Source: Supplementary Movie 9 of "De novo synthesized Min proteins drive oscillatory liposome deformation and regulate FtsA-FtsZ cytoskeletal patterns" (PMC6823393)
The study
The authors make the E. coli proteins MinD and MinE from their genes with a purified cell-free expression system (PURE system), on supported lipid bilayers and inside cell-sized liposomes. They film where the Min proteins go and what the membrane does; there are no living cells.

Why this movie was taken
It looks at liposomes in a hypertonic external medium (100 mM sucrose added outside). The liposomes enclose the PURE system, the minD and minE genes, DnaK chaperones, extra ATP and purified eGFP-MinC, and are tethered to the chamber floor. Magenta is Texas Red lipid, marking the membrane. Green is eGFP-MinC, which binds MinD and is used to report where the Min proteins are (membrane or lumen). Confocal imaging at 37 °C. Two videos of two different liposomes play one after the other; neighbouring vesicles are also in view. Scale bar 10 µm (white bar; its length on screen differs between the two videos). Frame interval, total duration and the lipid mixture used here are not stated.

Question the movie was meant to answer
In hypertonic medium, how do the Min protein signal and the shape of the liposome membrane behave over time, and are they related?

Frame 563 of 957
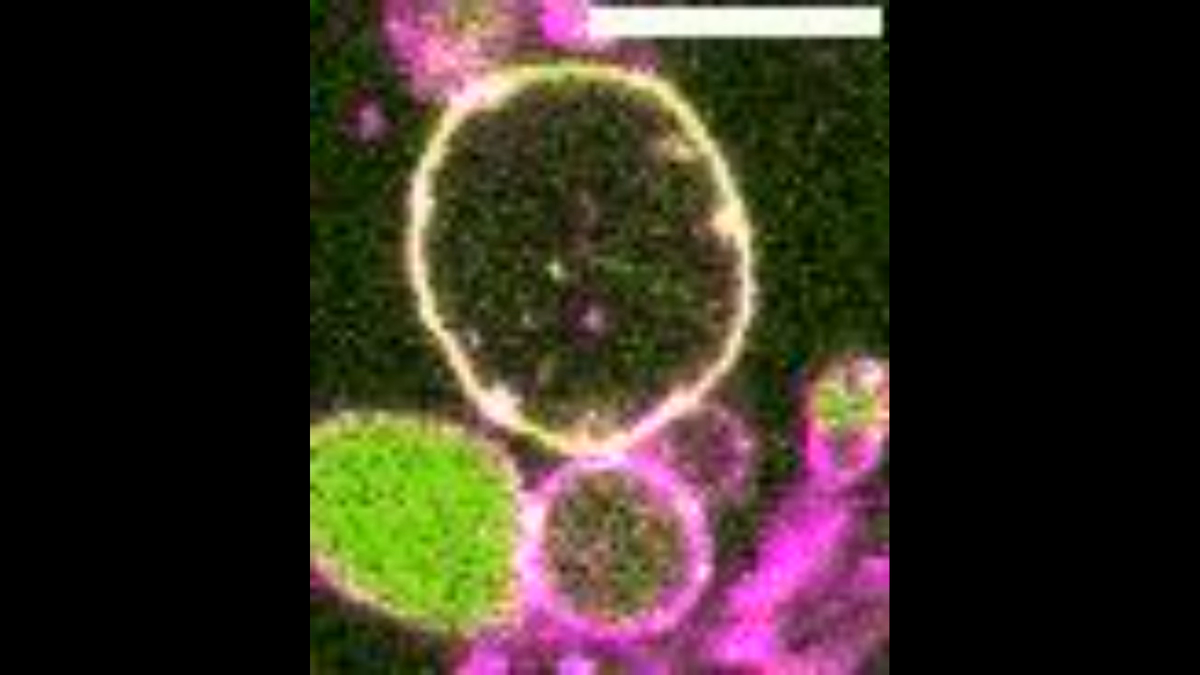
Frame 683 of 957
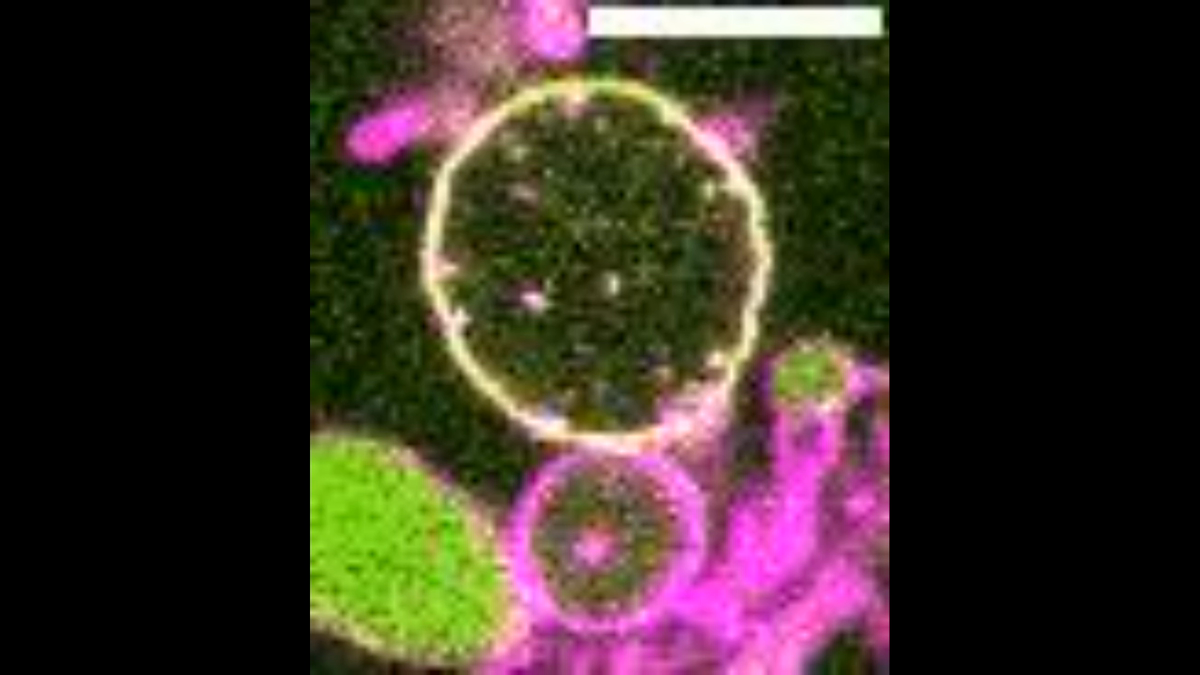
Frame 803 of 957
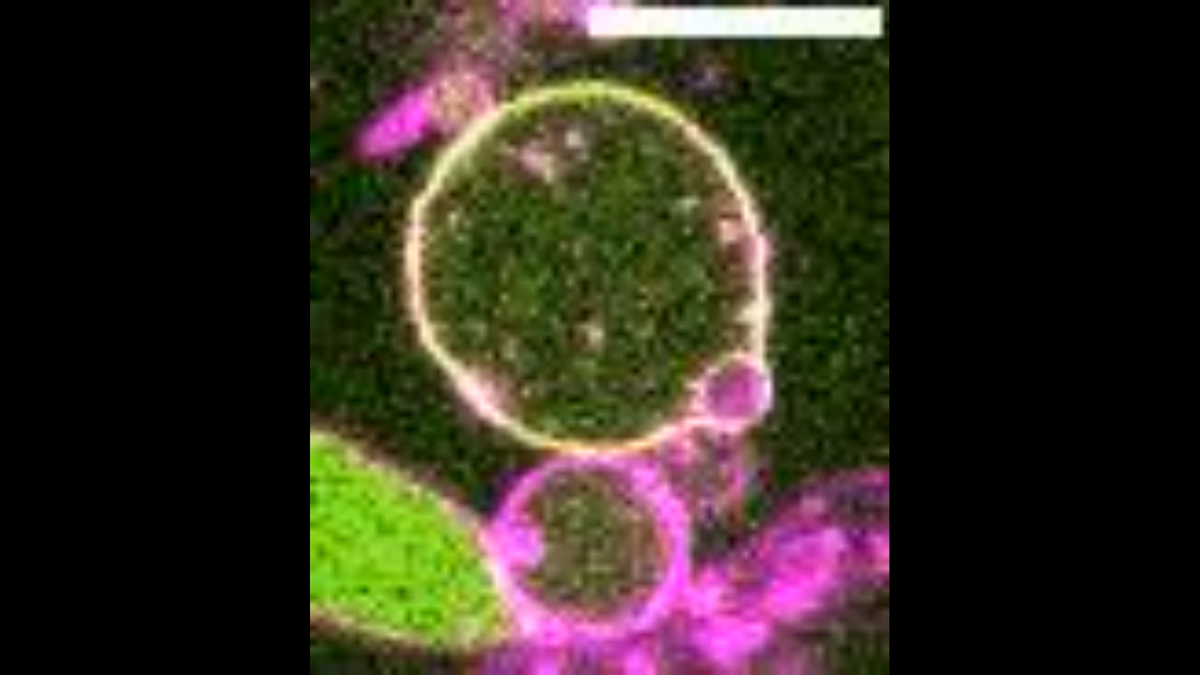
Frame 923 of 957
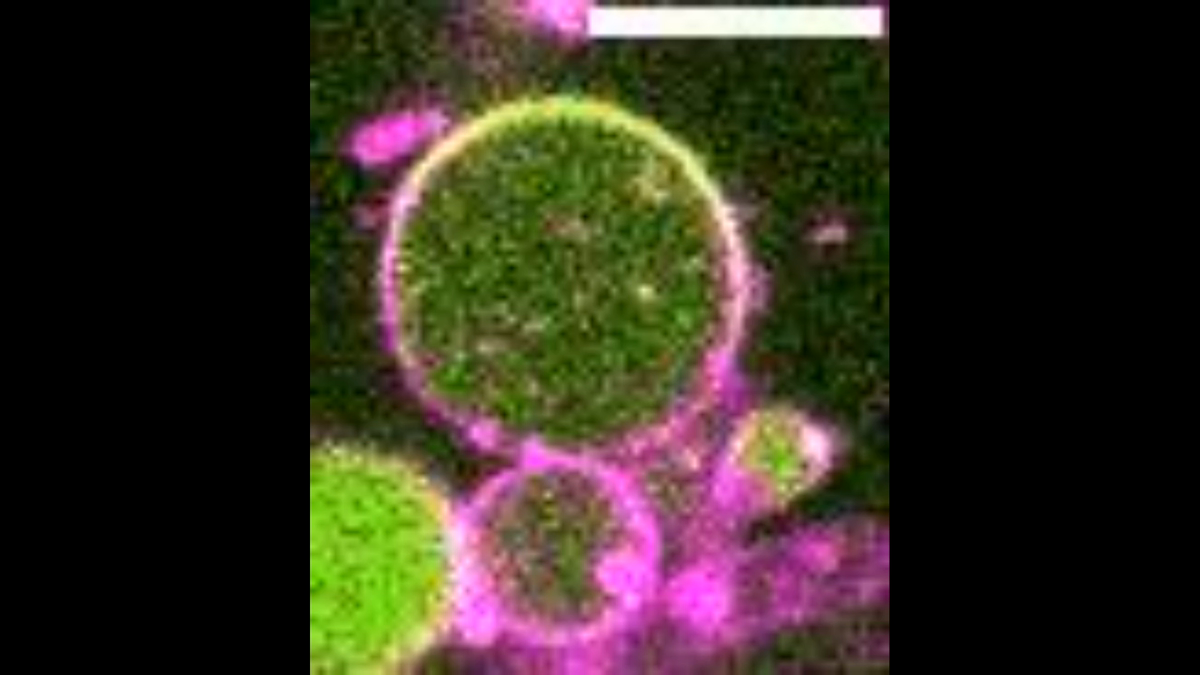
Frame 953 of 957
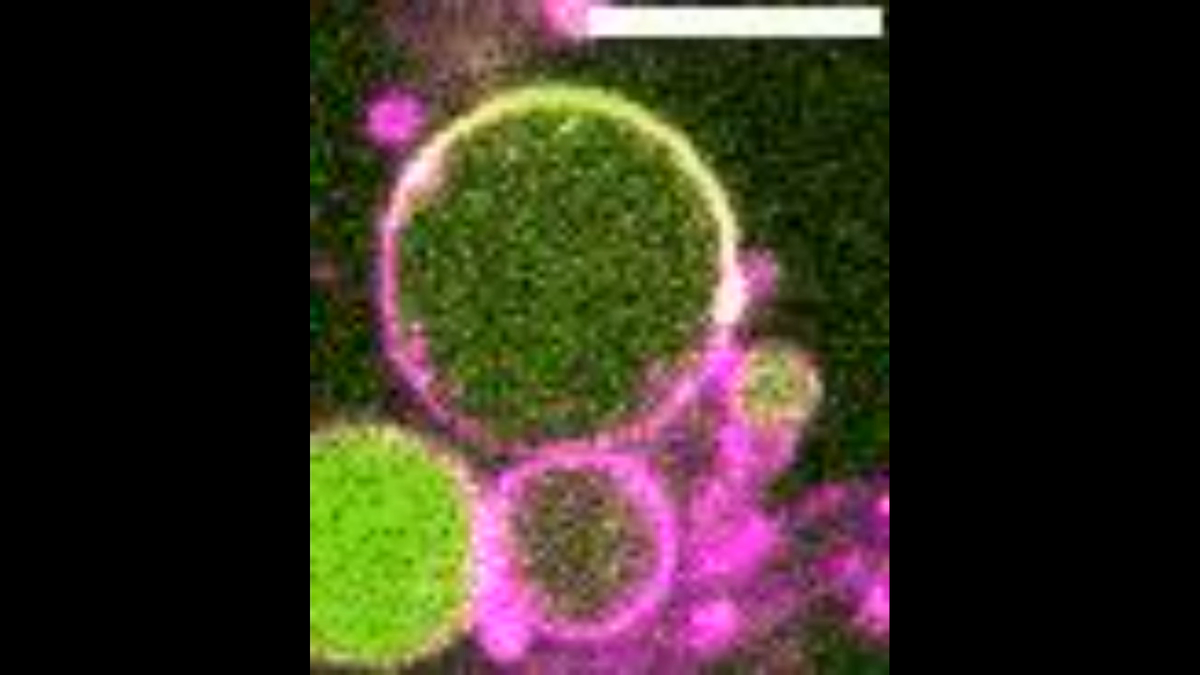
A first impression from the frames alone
Whole-membrane pulsing gives way to a long-lived partial MinD cap. Seen: after three full-coverage pulses (from 539, 659 and 773), release around 843 leaves a dimmer lumen and a faint residual arc. From about 863 MinC is concentrated on half to two thirds of the rim and persists to the end, drifting slightly, while the lumen keeps much of its MinC and the vesicle stays nearly round. Established: Min systems in confinement can show pulses, circling waves, oscillations and more static patterns, depending on protein ratio and volume. Inference: residual membrane MinD seeds the next pattern by cooperative recruitment, while ongoing synthesis, MinD:MinE ratio or ATP state moves the system to another regime. The neighbour's bright lumen shows no similar dimming, which argues against general bleaching as the cause of the dim lumen.

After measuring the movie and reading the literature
Whole-membrane Min pulses give way to one-sided cap
In one of two filmed cell-sized liposomes, bacterial Min proteins coat and leave the whole membrane three times, then gather on about half of it until the clip ends while the liposome stays round, an outcome the source paper already states in one sentence.

The cause of the switch, and where the protein sits in three dimensions, cannot be tested with this movie: there is one optical section, one reporter, and the clip ends with the cap present.

What is seen is clear. In one of the two liposomes of Movie 9, three pulses cover over 90% of the rim; then an arc forms and settles at about half the circumference for the last 16 images. The other liposome shows only whole-rim pulses. The cap drifts about 35 degrees in one direction, and the liposome is as round with it as between pulses (radial variation 0.85%, against 1.6-2.3% in pulses).

One of the first reader's supporting claims was wrong: the bright neighbour does dim, because it is pulsing too. Its full recovery still argues against bleaching.

The first reader proposed that residual protein seeds the cap. The visible arc lies on the same side, but it has gone by 847-859, before the cap appears. Over those images the lumen reaches only about 106, whereas it refilled to nearly 140 after both earlier pulses at the same delay. The shortfall holds for four rim thresholds. I infer that some MinC stayed bound above or below the section. In Movie 6 clip 1 the lumen is likewise low with a bare rim during circling, but it never recovers there, so lasting signal loss would look the same; clip 2 is not informative. The coverage-lumen line is also off by 15 units in pulse 3. The inference is thus plausible, not shown, and rests on one release of one liposome.

In other movies, both Movie 6 clips chosen by the authors as leaving pulsing go to partial arcs; the clip 2 arc covers about half the rim for some 45 images and then leaves the plane. The Movie 8 liposome pulses without a cap in the panels viewed.

The paper already says that after a few pulses these hypertonic liposomes relax into a stable sphere even with a polarised Min distribution, and plots pulsing turning into other modes. Fig. 5c stops at full coverage, and Supplementary Figs 10 and 11 plot other summaries. Elsewhere, pulsing followed by pole-to-pole and travelling waves is established in droplets (PMC6667215), with stationary inhomogeneous states in theory (PMC9177070).

The finding is real, ordinary and already in the source. What is left is the unrefilled lumen before the switch, n = 1.

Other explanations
(1) The visible residual arc seeds the cap, about 0.15 as stated. For: same side (117-127 and 85-102 deg). Against: it had cleared at 847-859, and the first cap image already covers 0.44 of the rim.
(2) Stationary rather than turning cap, about 0.3 (sub-case of the best explanation). For: small drift, stable coverage. Against: drift goes one way; the similar Movie 6 clip 2 arc later vanished.
(3) Bleaching or leakage explains the low lumen, about 0.1. Against: neighbour lumen recovers to 195-199, Supp. Fig. 8 liposome 3 is constant, the lumen falls in one step after pulse 3. For: the lumen never returns to 140 within the clip. It would not by itself explain a one-sided cap.
(4) Focus drift or optical shadow, about 0.05. Against: the same lower rim was bright in pulses, radius unchanged, red rim present all round.
(5) Falling ATP or changing MinD:MinE ratio as cause: untested here; the paper suggests ATP depletion for attenuating liposomes only.

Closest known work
Nearest: PMC6823393, the source (opened, passages and figures): states the polarised distribution on a stable sphere after a few pulses. Left over: only the time course of this one liposome and its unrefilled lumen.
PMC6667215 (opened, passages): microdroplets go from pulsing to pole-to-pole to travelling waves, also in simulation. Same order; differs in purified proteins and droplets.
PMC9177070 (opened, passages): MinD/MinE balance selects the mode; stationary inhomogeneous states in theory at low MinE. Covers a near-static cap.
PMC9569390 (opened, passages): Min modes, and static bipolar localisation with FtsZ, in vesicles.
PMC7986748 (search abstract only): MinDE deforming giant vesicles.

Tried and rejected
Neighbour-lumen region in a check was misplaced over black padding; redone in a check. Bleaching, leakage and focus were checked with neighbour, background, radius and red-channel traces; leakage is disfavoured, not excluded. Rim brightness was not used for a mass budget because of the plateau near 230. Movie 6 was first taken as a clean control for out-of-plane binding; a check showed it cannot separate that from a lasting loss of lumen signal, so it was downgraded. The Movie 6 clip 2 arc was first read as about 60 images; at coverage of 0.4 or more it is about 45. Radial CV omits the bottom contact zone and probably underestimates deformation in pulses 1 and 2. Seconds per image could not be assigned.

